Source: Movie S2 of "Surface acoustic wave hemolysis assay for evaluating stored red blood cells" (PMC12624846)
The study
The authors test a microfluidic assay in which surface acoustic waves, which both push on and heat the sample, are applied to refrigerated human donor red blood cells. Cells from six donors were sampled weekly over 42 days of storage.

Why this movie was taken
It is the electrical heating control, with heat but no acoustic waves. Red blood cells diluted 1:10 in PBS fill a PDMS channel (1 mm wide, 80 µm high) on a transparent heating plate with its controller set to a final 80 °C. Donor and storage day are not stated. Single-panel brightfield, 10x objective, no fluorescent marker; the authors read average grey level over the channel. Recorded at 2.5 frames per second; the printed clock runs from 00:00:00 to 00:01:34, and playback is sped up tenfold. Temperature is not printed. Scale bar 100 µm.

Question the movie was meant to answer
What happens to the appearance, arrangement and brightness of the red blood cell sample during electrical heating, when, and where in the channel?

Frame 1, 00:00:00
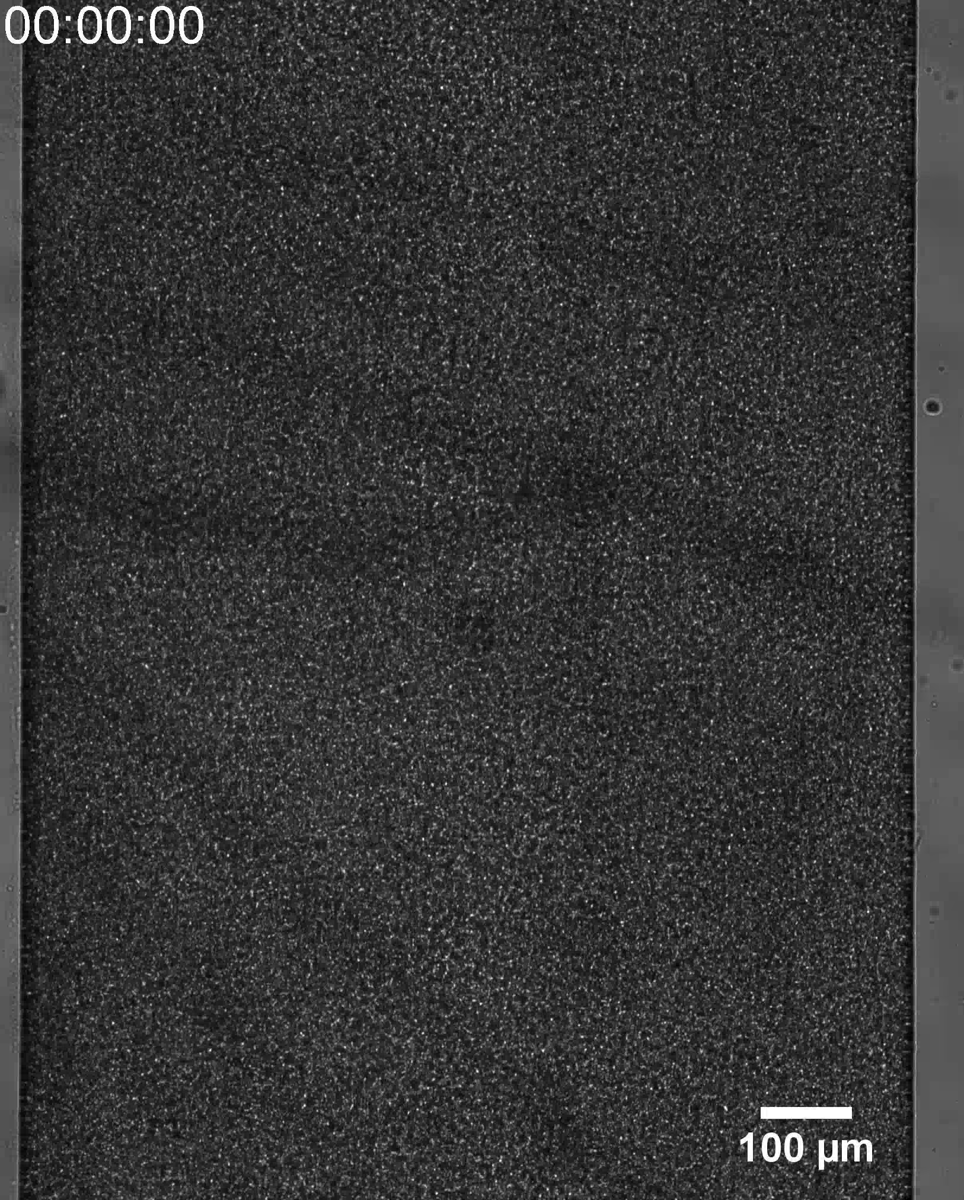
The system is a dense suspension of human red blood cells in buffered saline. Each cell is a membrane bag packed with haemoglobin, with no nucleus or organelles. Its lipid bilayer is anchored to a spectrin-actin skeleton that gives it shape and lets it deform and recover, while ion pumps keep its volume in check. In cold storage, cells are known to lose ATP, shed membrane and become rounder and more fragile, which is why membrane stability is worth testing. This control applies heat alone. In earlier work, spectrin unfolded near 49–50 °C and the cells budded and became spheres; hotter still, membranes leak and haemoglobin denatures. The question is when that happens here, and whether cells lyse, clump or both.

At the start the cells appear largely intact. They fill the channel from wall to wall as a fine, dense grain, and the channel is darker than the cell-free PDMS beside it because haemoglobin-rich cells absorb and scatter light. Slightly darker patches and a faint band across the middle probably reflect uneven cell density or illumination. No clumps or cleared zones are visible. Cells overlap through the 80 µm depth, so individual shapes, and any storage damage, cannot be judged.

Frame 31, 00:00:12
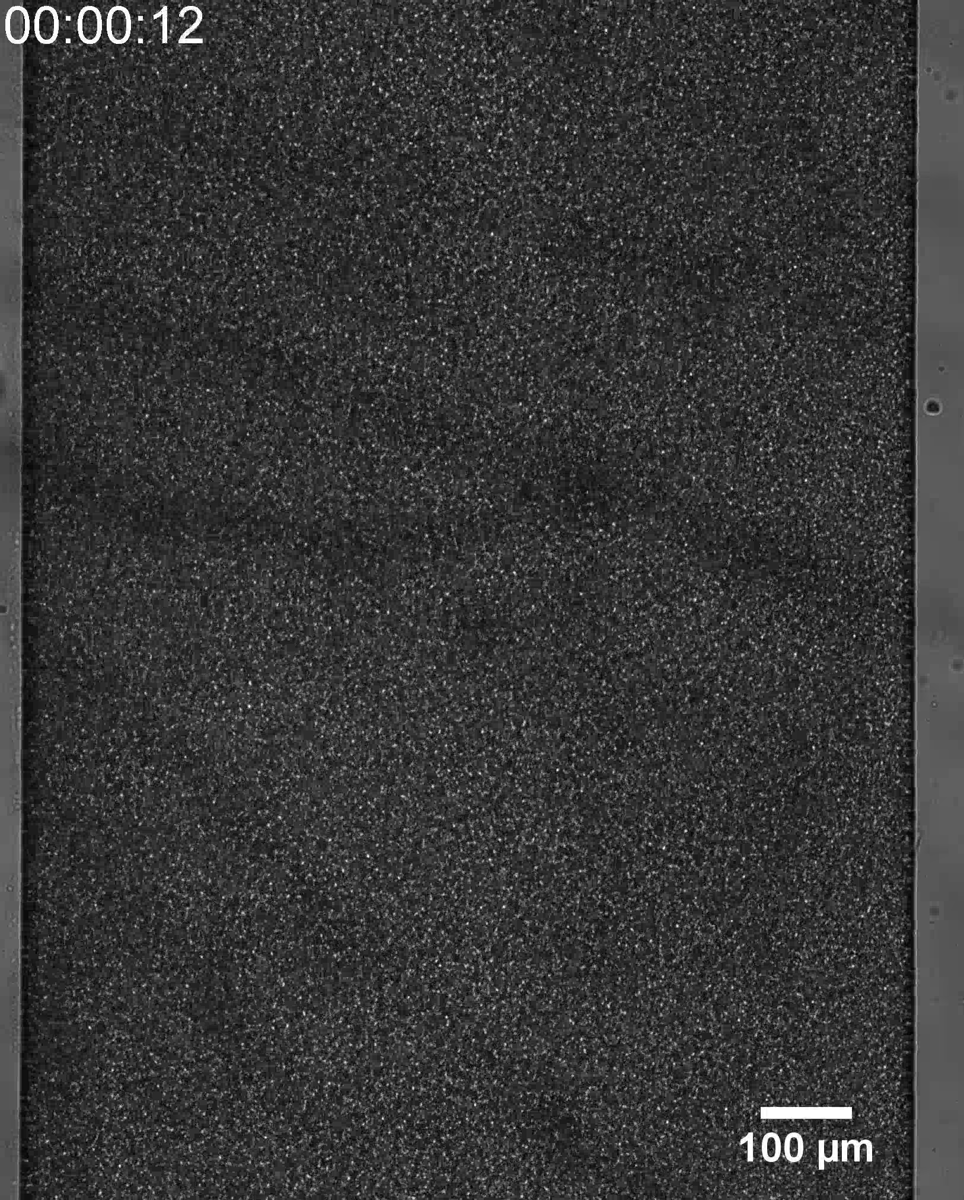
The red cells still hold together as a dense suspension after 12 s of recording. The channel remains dark and filled from wall to wall, with no clumping or brightening front; it brightens by only about 2%, evenly along its length. The haemoglobin-rich cells have therefore neither lysed in large numbers nor aggregated visibly. Most of the sample has probably not yet reached temperatures at which membranes fail quickly, although the actual temperature is not shown.

The grain keeps its contrast, so the cells' lens effect has not weakened. What does change is its detail: the pattern of bright points slowly loses its resemblance to the first frame without any shared flow along the channel. Cells that are settling, turning or jostling in place would do this, and so would a small thermal focus shift; single cells cannot be resolved well enough to choose. The darker bands and patches stay in place, which fits fixed shadowing or illumination better than a moving difference in cell density, though a still suspension could also preserve them.

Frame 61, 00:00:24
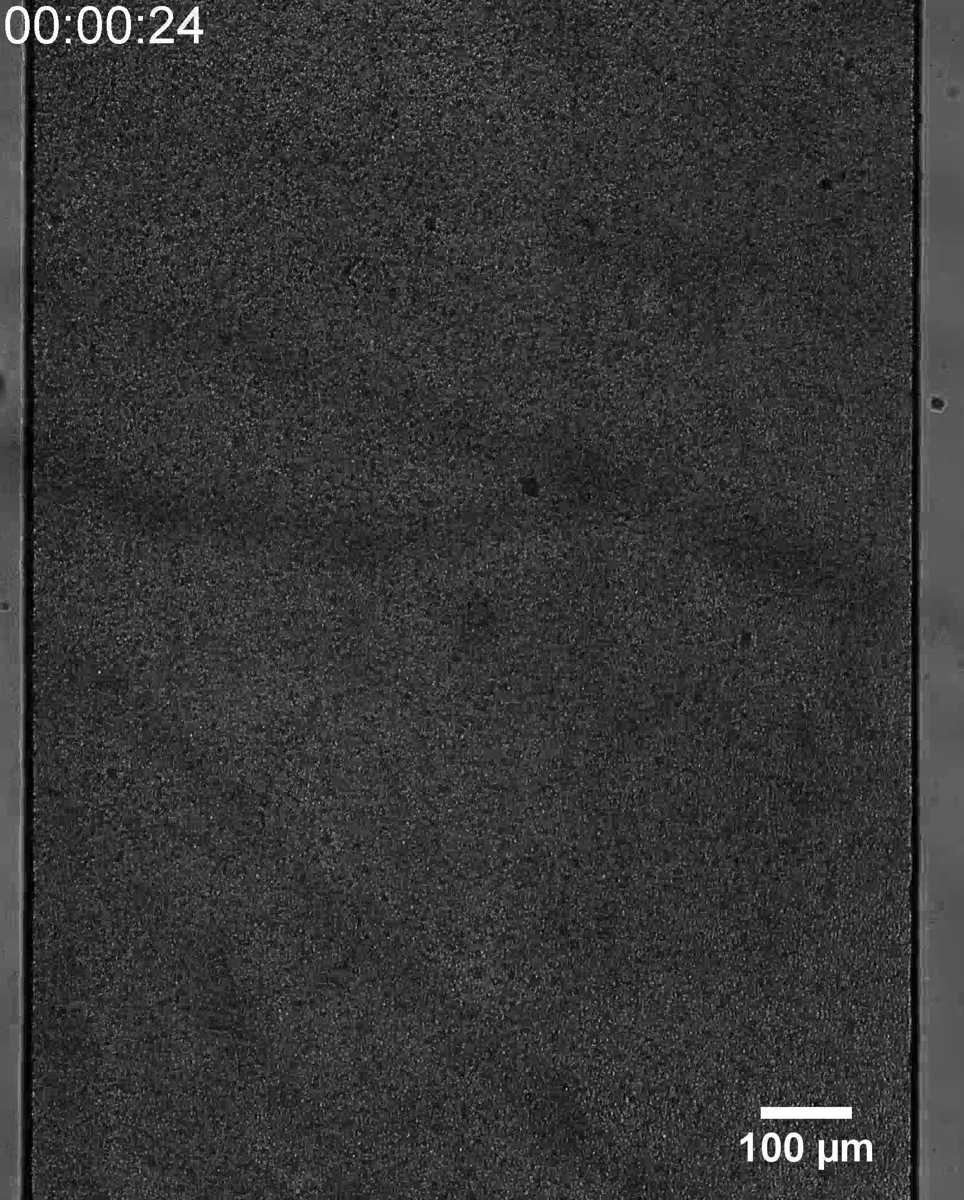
The red cells still fill the channel without mass lysis or clumping at 24 s. It remains much darker than the PDMS from wall to wall and its mean brightness has barely moved, so intact cells are probably still blocking and scattering most of the light. What changes is how each cell bends it. The bright points fade first at the scale-bar end, from about 16 s, and the fading then crosses the channel diagonally. By 24 s most of the field is a finer, flatter grain, while the scale-bar corner has already passed its faintest point at about 22–23 s and is regaining contrast, and the far diagonal corner is still fading.

Heat-weakened spectrin could be letting the cells round up or bud, which would alter their lens effect, and settling is another possibility. However, a smooth sweep across the field suits a tilted focal plane passing through the cells. The channel walls sharpen into dark lines over the same seconds and the scene shifts slightly, so thermal expansion moving the focal plane may explain much or all of the fading. The few dark specks now visible sharpen in place, which fits debris or small cell clusters coming into focus better than new heat-driven aggregation.

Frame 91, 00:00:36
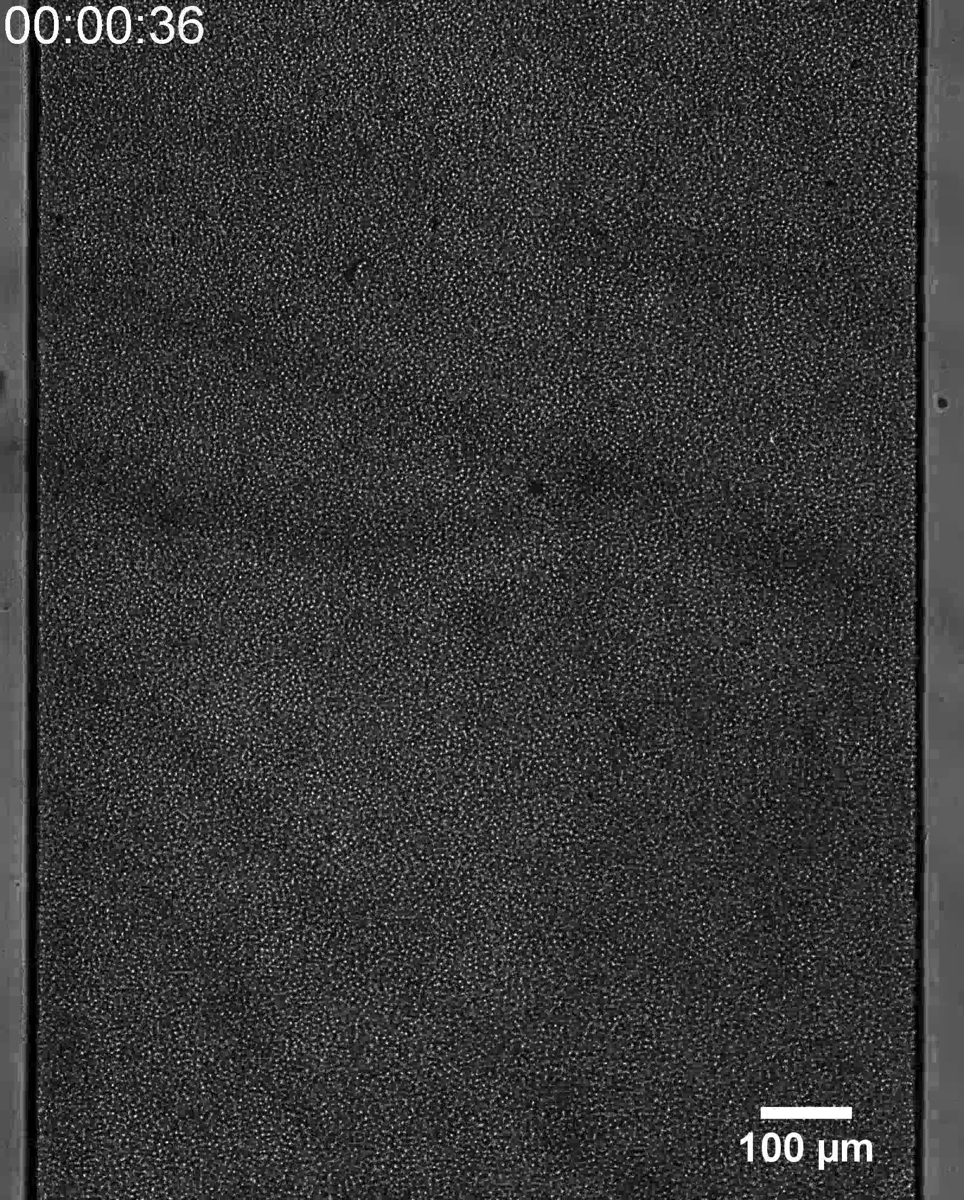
The red cells are bending light differently again, still without bursting or clumping in large numbers. The faded points return as crisp, evenly spaced bright dots with darker surrounds, about 6 µm apart, roughly single-cell spacing. The recovery, begun at the scale-bar corner, crosses the channel diagonally and reaches the farthest corner at about 27–28 s. Contrast peaks at about 31 s at the scale-bar corner and at 35–36 s elsewhere, so by 36 s that corner is already dimming again. The dots also look rounder than the slightly elongated grain of 26–30 s.

Cells turning from discs into spheres would behave this way: with spectrin weakened by heat, each haemoglobin-filled cell would become a stronger lens, and the sweep could follow uneven heating. However, the dark specks blur as the dots sharpen, the scene keeps shifting, and places that were bright at 12 s now tend, weakly, to be dark. That reversal with the cells still in place is what passing through focus does, so a tilted, drifting focal plane could produce the same fade and return. Rounding is plausible but unproven. Channel brightness stays within a few per cent of the start, so most haemoglobin is probably still inside cells.

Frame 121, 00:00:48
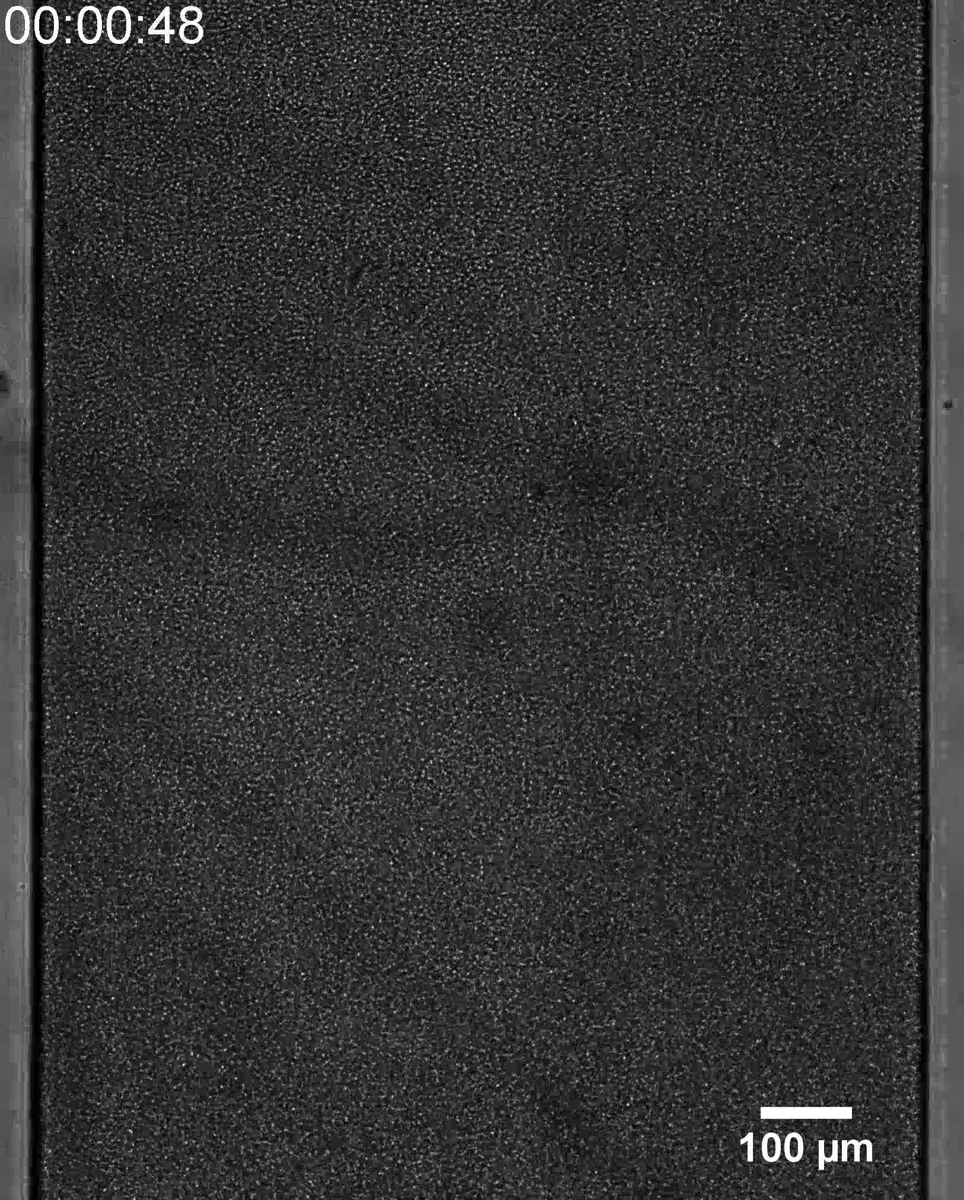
The red cells are still not lysing in large numbers, but their optical pattern is losing its order. The crisp, evenly spaced dots of 36 s first dim, remaining regular until about 40 s, then break into a finer, uneven grain with scattered small bright points by 44–48 s. The change is more advanced toward the scale-bar end of the channel, while the diagonally opposite end still keeps some of the dot pattern.

Budding is one candidate: in earlier work, cells heated past spectrin unfolding shed small haemoglobin-filled vesicles, which would replace one strong lens per cell with several weaker scatterers. Yet the number of distinct bright points falls by about a quarter rather than rising, no buds are resolved, and the scale-bar end leads again as it did in the earlier sweep. A tilted, still drifting focal plane therefore remains at least as likely.

The channel darkens by about a tenth between 36 and 42 s, then begins to recover slightly, while the PDMS stays steady. This is the opposite of the clearing expected from mass lysis; changed scattering by misshapen or refocused cells could cause it. No clumps or cell-free gaps appear.

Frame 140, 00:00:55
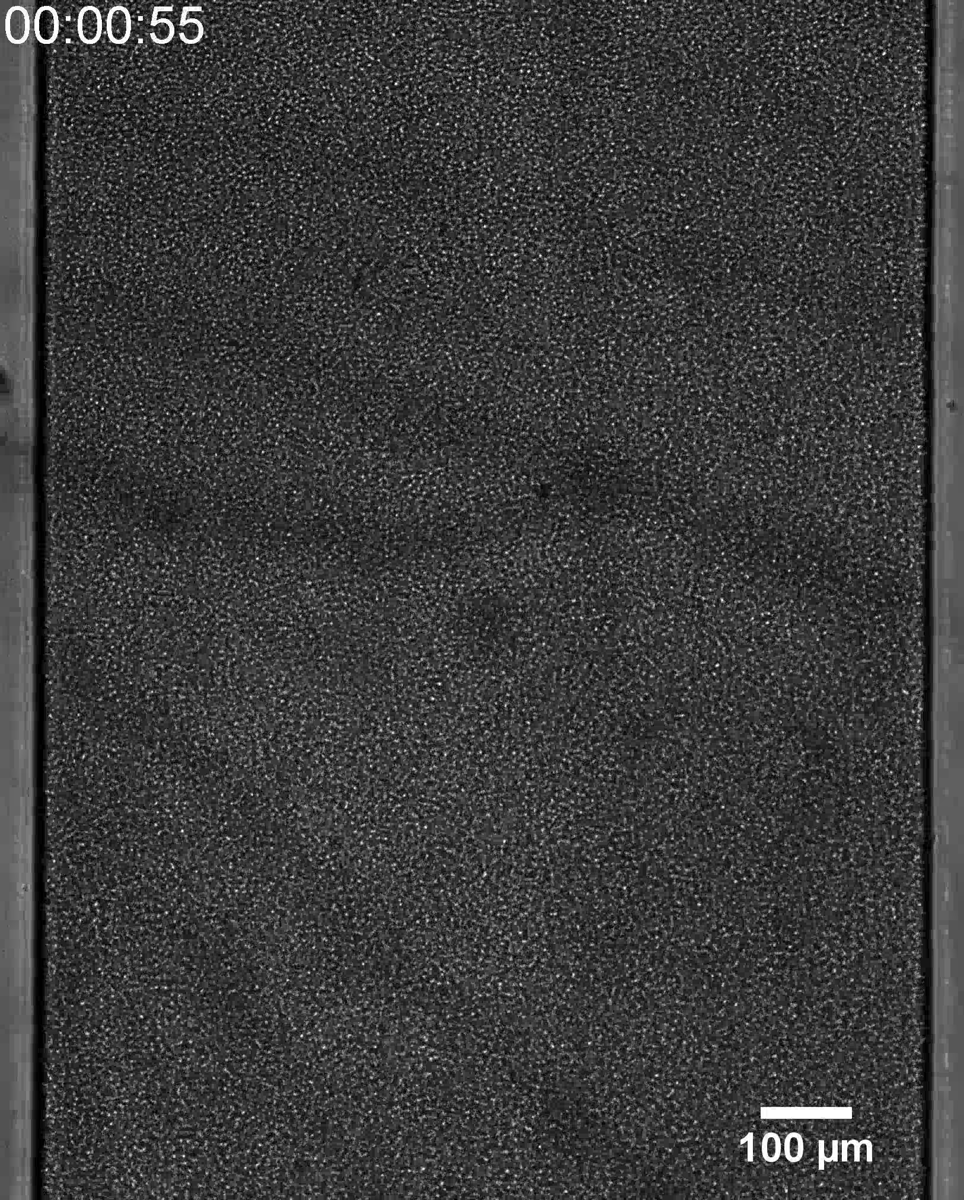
The red cell sample is now letting distinctly more light through as its cells change their optical pattern from wall to wall. The channel brightens by about 17% from 48 to 55 s, mostly after 51 s, taking it above its starting level, while the PDMS stays steady. The fine, uneven grain of 48 s changes little until about 50 s, then coarsens and gains contrast, fastest from 53 to 55 s. Bright points become larger and partly join into short, irregular chains with dark gaps between them, rather than the evenly spaced dots of 36 s.

Cells rounding into smoother spheres could focus more light forward, and membranes beginning to leak haemoglobin would lower scattering; both would brighten the channel. In a closely related assay on whole blood, the authors took the last peak of this average grey level as the point by which most red cells had lysed (PMC12728720), so this rise may be the approach to lysis. Yet nearly every cell-scale point here is gaining contrast, so mass loss of haemoglobin has not happened. Focus drift could also enlarge the points, but it would not obviously brighten the whole channel this much. Cells may be sticking to neighbours where points join, but no distinct clumps or cell-free spaces have formed.

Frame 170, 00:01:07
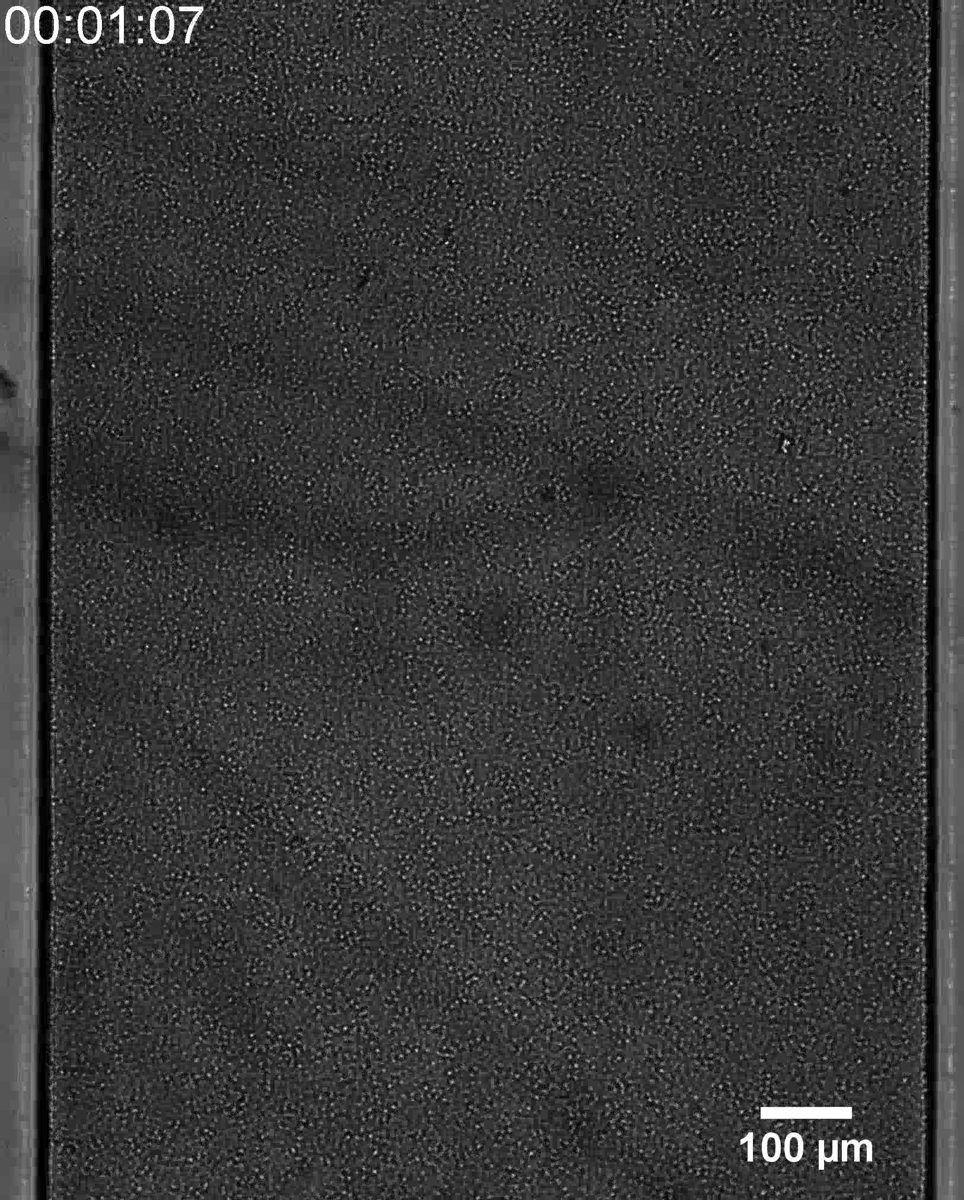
The red cells reach their sharpest, brightest state and then begin to disappear one by one, most likely by lysis. The joined chains of 55 s resolve by 59–61 s into separate bright dots about 6.5 µm apart, as rounded, haemoglobin-filled cells would appear, so most cells stay apart rather than clumping. The channel brightens with them and peaks at about 61–62 s, some 22% above its starting level, across its whole length. In a related assay such a peak marks the lysis point (PMC12728720).

From about 63–64 s, individual dots go out beside neighbours that stay crisp, leaving flat grey gaps a few cells across, up to about 20 µm. By 67 s roughly 40% of the cells have lost most of their contrast. A cell whose membrane fails would do this, because escaping haemoglobin removes its refractive contrast. Focus drift cannot easily explain it: at 24 s the dots faded smoothly and together, without such gaps. Loss is scattered through the whole channel, with at most about a second's lead near the wall opposite the scale bar, so there is no lysis front.

The channel dims back to near its starting level by 67 s, with the darkening equal where cells have gone and where they remain. Something spread through the depth, probably protein starting to turn turbid, already outweighs the loss of scattering cells.

